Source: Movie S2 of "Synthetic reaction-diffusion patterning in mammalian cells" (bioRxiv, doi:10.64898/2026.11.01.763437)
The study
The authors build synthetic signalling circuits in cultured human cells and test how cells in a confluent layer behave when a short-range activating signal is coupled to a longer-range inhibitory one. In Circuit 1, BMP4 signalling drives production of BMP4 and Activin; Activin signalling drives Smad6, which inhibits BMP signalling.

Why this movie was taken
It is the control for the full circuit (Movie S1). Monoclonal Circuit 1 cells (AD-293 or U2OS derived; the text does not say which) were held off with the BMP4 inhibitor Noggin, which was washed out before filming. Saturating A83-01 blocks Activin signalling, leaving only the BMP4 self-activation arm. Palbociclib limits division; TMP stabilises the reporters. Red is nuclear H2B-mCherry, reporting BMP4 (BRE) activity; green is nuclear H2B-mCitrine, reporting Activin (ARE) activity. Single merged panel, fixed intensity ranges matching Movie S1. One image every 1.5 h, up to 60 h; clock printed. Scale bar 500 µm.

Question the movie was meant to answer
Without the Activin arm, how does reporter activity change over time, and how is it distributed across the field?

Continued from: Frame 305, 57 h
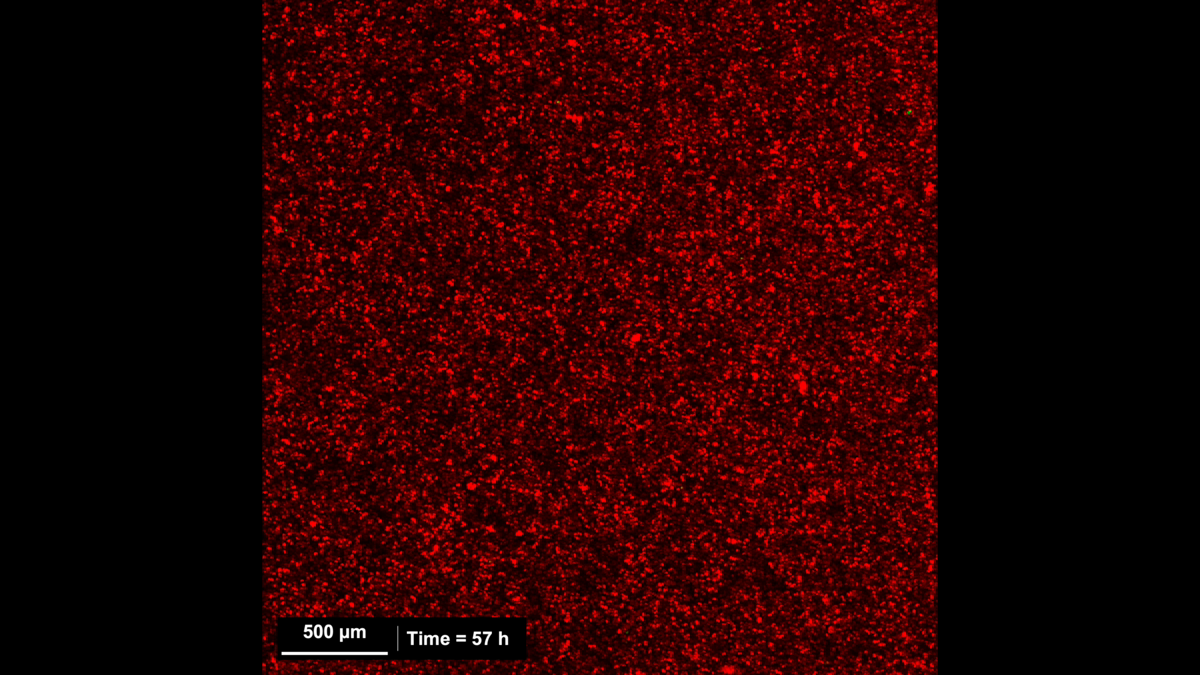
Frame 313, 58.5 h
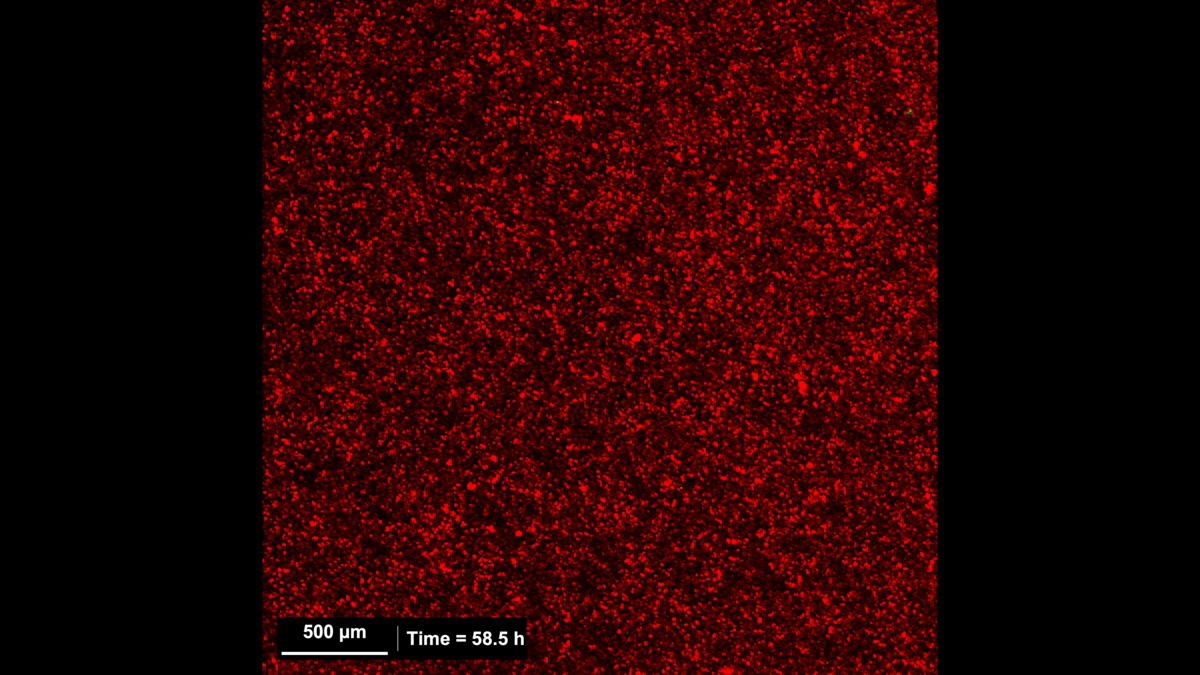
The layer's BMP response rises again by a little under 4%, so it is climbing more slowly in proportion but has not reached a plateau. Most H2B-mCherry nuclei keep their places and strength, and the dim signal between them gains in both halves. Only one or two bright nuclei in a hundred dim, equally sharp nuclei show that focus is unchanged, and so the layer is evening out because weak cells are catching up on shared BMP4. TMP-stabilised reporter integrates past activity, so this slow climb would also fit BRE activity that is already at its ceiling.

The two members of the strong pair have drawn together into one bright cluster with their neighbour, and the rounded nucleus near the centre persists. Neither site has a halo. Darker patches persist without regular spacing, so no pattern is emerging without the Activin arm.

The clearest H2B-mCitrine spot persists, and about fifteen isolated spots are now present. They remain rare single points in a layer where thousands of nuclei are BMP-active, consistent with a nearly complete Activin blockade.

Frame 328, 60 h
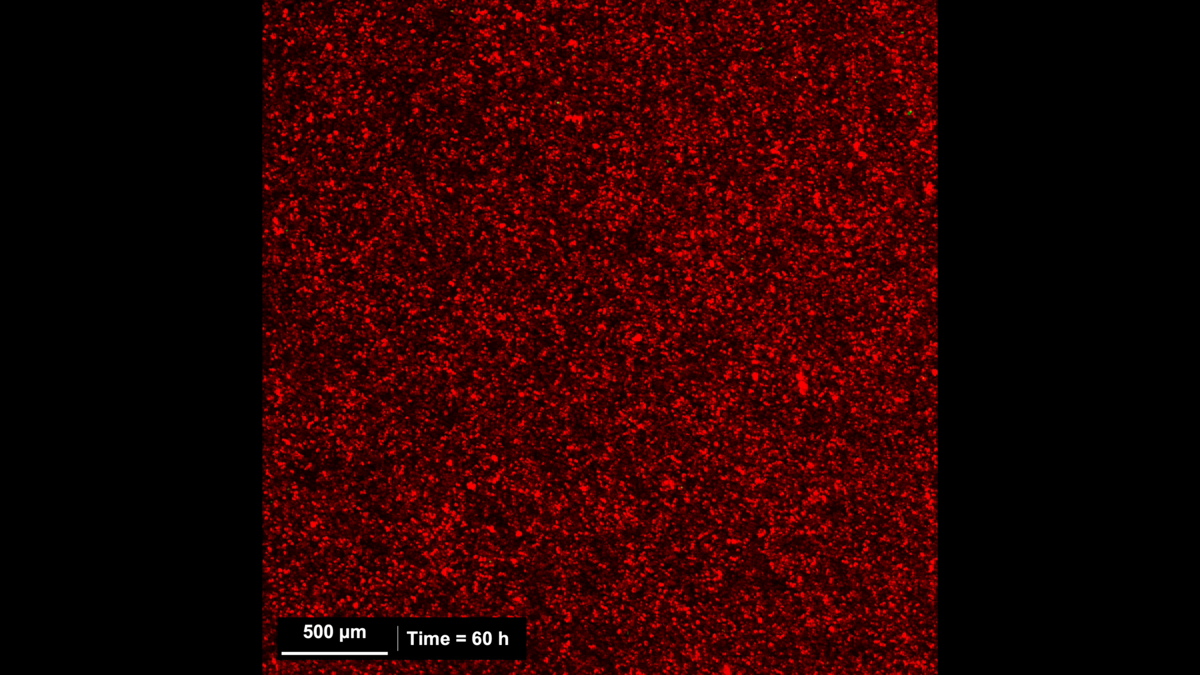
The cells end the film in a widespread BMP-active state that is still strengthening: this last step adds more than 4%, as much as the recent steps or slightly more. Most H2B-mCherry nuclei keep their places, and weaker ones gain in both halves. The strong pair and its neighbour form one bright cluster without a halo, the rounded nucleus near the centre persists, and the darker patches stay put but are less dark relative to the rest.

Self-activation without the Activin arm has therefore filled the layer gradually, leaving neighbours unequal but forming no regular spots. Reporter rose ever faster until about 37 h and then climbed almost linearly to the end. That shape fits a positive loop whose BRE activity has come close to its ceiling while stable reporter keeps accumulating, although nothing here measures BRE activity directly. Only Activin-driven Smad6 is blocked. In the chick limb BMP itself induces Smad6 (PMC2663054), so endogenous Smad6 could help set the ceiling here.

Isolated H2B-mCitrine spots reach about sixteen by the end, probably rare escaping cells or autofluorescent debris. No domain forms, so Activin signalling stayed broadly blocked.

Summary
In Circuit 1 cells, BMP4 drives its own production through BMP signalling and should also induce Activin. A83-01 blocks the Activin response, and with it the Activin-driven induction of Smad6, so self-activation runs without its designed brake. At 13.5 h the layer was almost silent, with weakly H2B-mCherry-positive cells scattered through it and a few strong ones. Mean reporter then rose about sixfold by 24 h and a further 4.5-fold by 36 h, in ever larger steps, as resident cells crossed the detection threshold singly and in loose groups. From about 37 h it climbed almost linearly, doubling between 36 and 48 h, and it was still rising at 60 h, about 30% above 51 h. Both halves of the layer rose together. One started about 50% richer, and the difference shrank to about 15%. No front or ring spread from the strongest cells, which fits BMP4 made and shared throughout the layer. H2B-mCitrine stayed at two to five isolated spots until 51 h and about sixteen at 60 h, as expected if Activin signalling was almost fully blocked.

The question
The movie answers clearly for reporter output. Without the Activin arm, H2B-mCherry rises from near darkness (13.5 h) through scattered cells (24 h) to a layer-wide response (36 to 51 h) that continues to strengthen to 60 h, with no plateau. Its distribution becomes steadily more even, but remains grainy from cell to cell, with a mild regional bias and irregular dark patches and no regularly spaced spots. In Movie S1, with the Activin arm intact and the same intensity ranges, H2B-mCherry starts earlier but ends at under a third of this level, stays in separate clusters, and is accompanied by thousands of H2B-mCitrine-positive nuclei. Regional unevenness falls about threefold between 24 and 60 h here but hardly changes there.

It answers only partly for signalling. The accelerating rise, seen in individual nuclei as well as in the layer, argues that BRE activity increased, as self-activation predicts, but slow recovery from Noggin could contribute. In the linear phase, stable reporter cannot tell rising from constant BRE activity.

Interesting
1. Neighbouring cells stay unequal to 60 h despite being monoclonal and probably sharing BMP4. Noisy circuit expression, receptor levels or reporter output could cause this. The inequality is clear; its cause is uncertain. Add uniform saturating BMP4, then compare pSmad1/5 with a constitutive nuclear marker cell by cell.

2. The earliest bright cells do not organise a growing halo. Nearest neighbours, within about 60 µm, start somewhat brighter than average, but that excess fades as the layer fills, whereas in Movie S1 it persists. In HEK293 cells carrying a Nodal activator circuit, positive cells did activate their immediate neighbours (PMC6303393). BMP4 may mix more widely here, or some bright cells may be poor or moving sources: one shifted almost 90 µm in 3 h. I am fairly confident of the lack of a growing halo, less of the reason. Mix a few BMP4-secreting cells into non-secreting reporter cells and measure response against distance, with a viability dye.

3. The rise changes from accelerating to linear at about 37 h. BMP signalling may have reached its ceiling, set by receptors, Smads or endogenous inhibitors such as Smad6, Smad7 or Noggin, while stable reporter integrates it. The change of shape is clear, and clipping affects too few nuclei to cause it; the mechanism is a guess. Use a destabilised BRE reporter, time-course pSmad1/5 and inhibitor transcripts, and late Noggin addition to test whether the response still depends on BMP4.

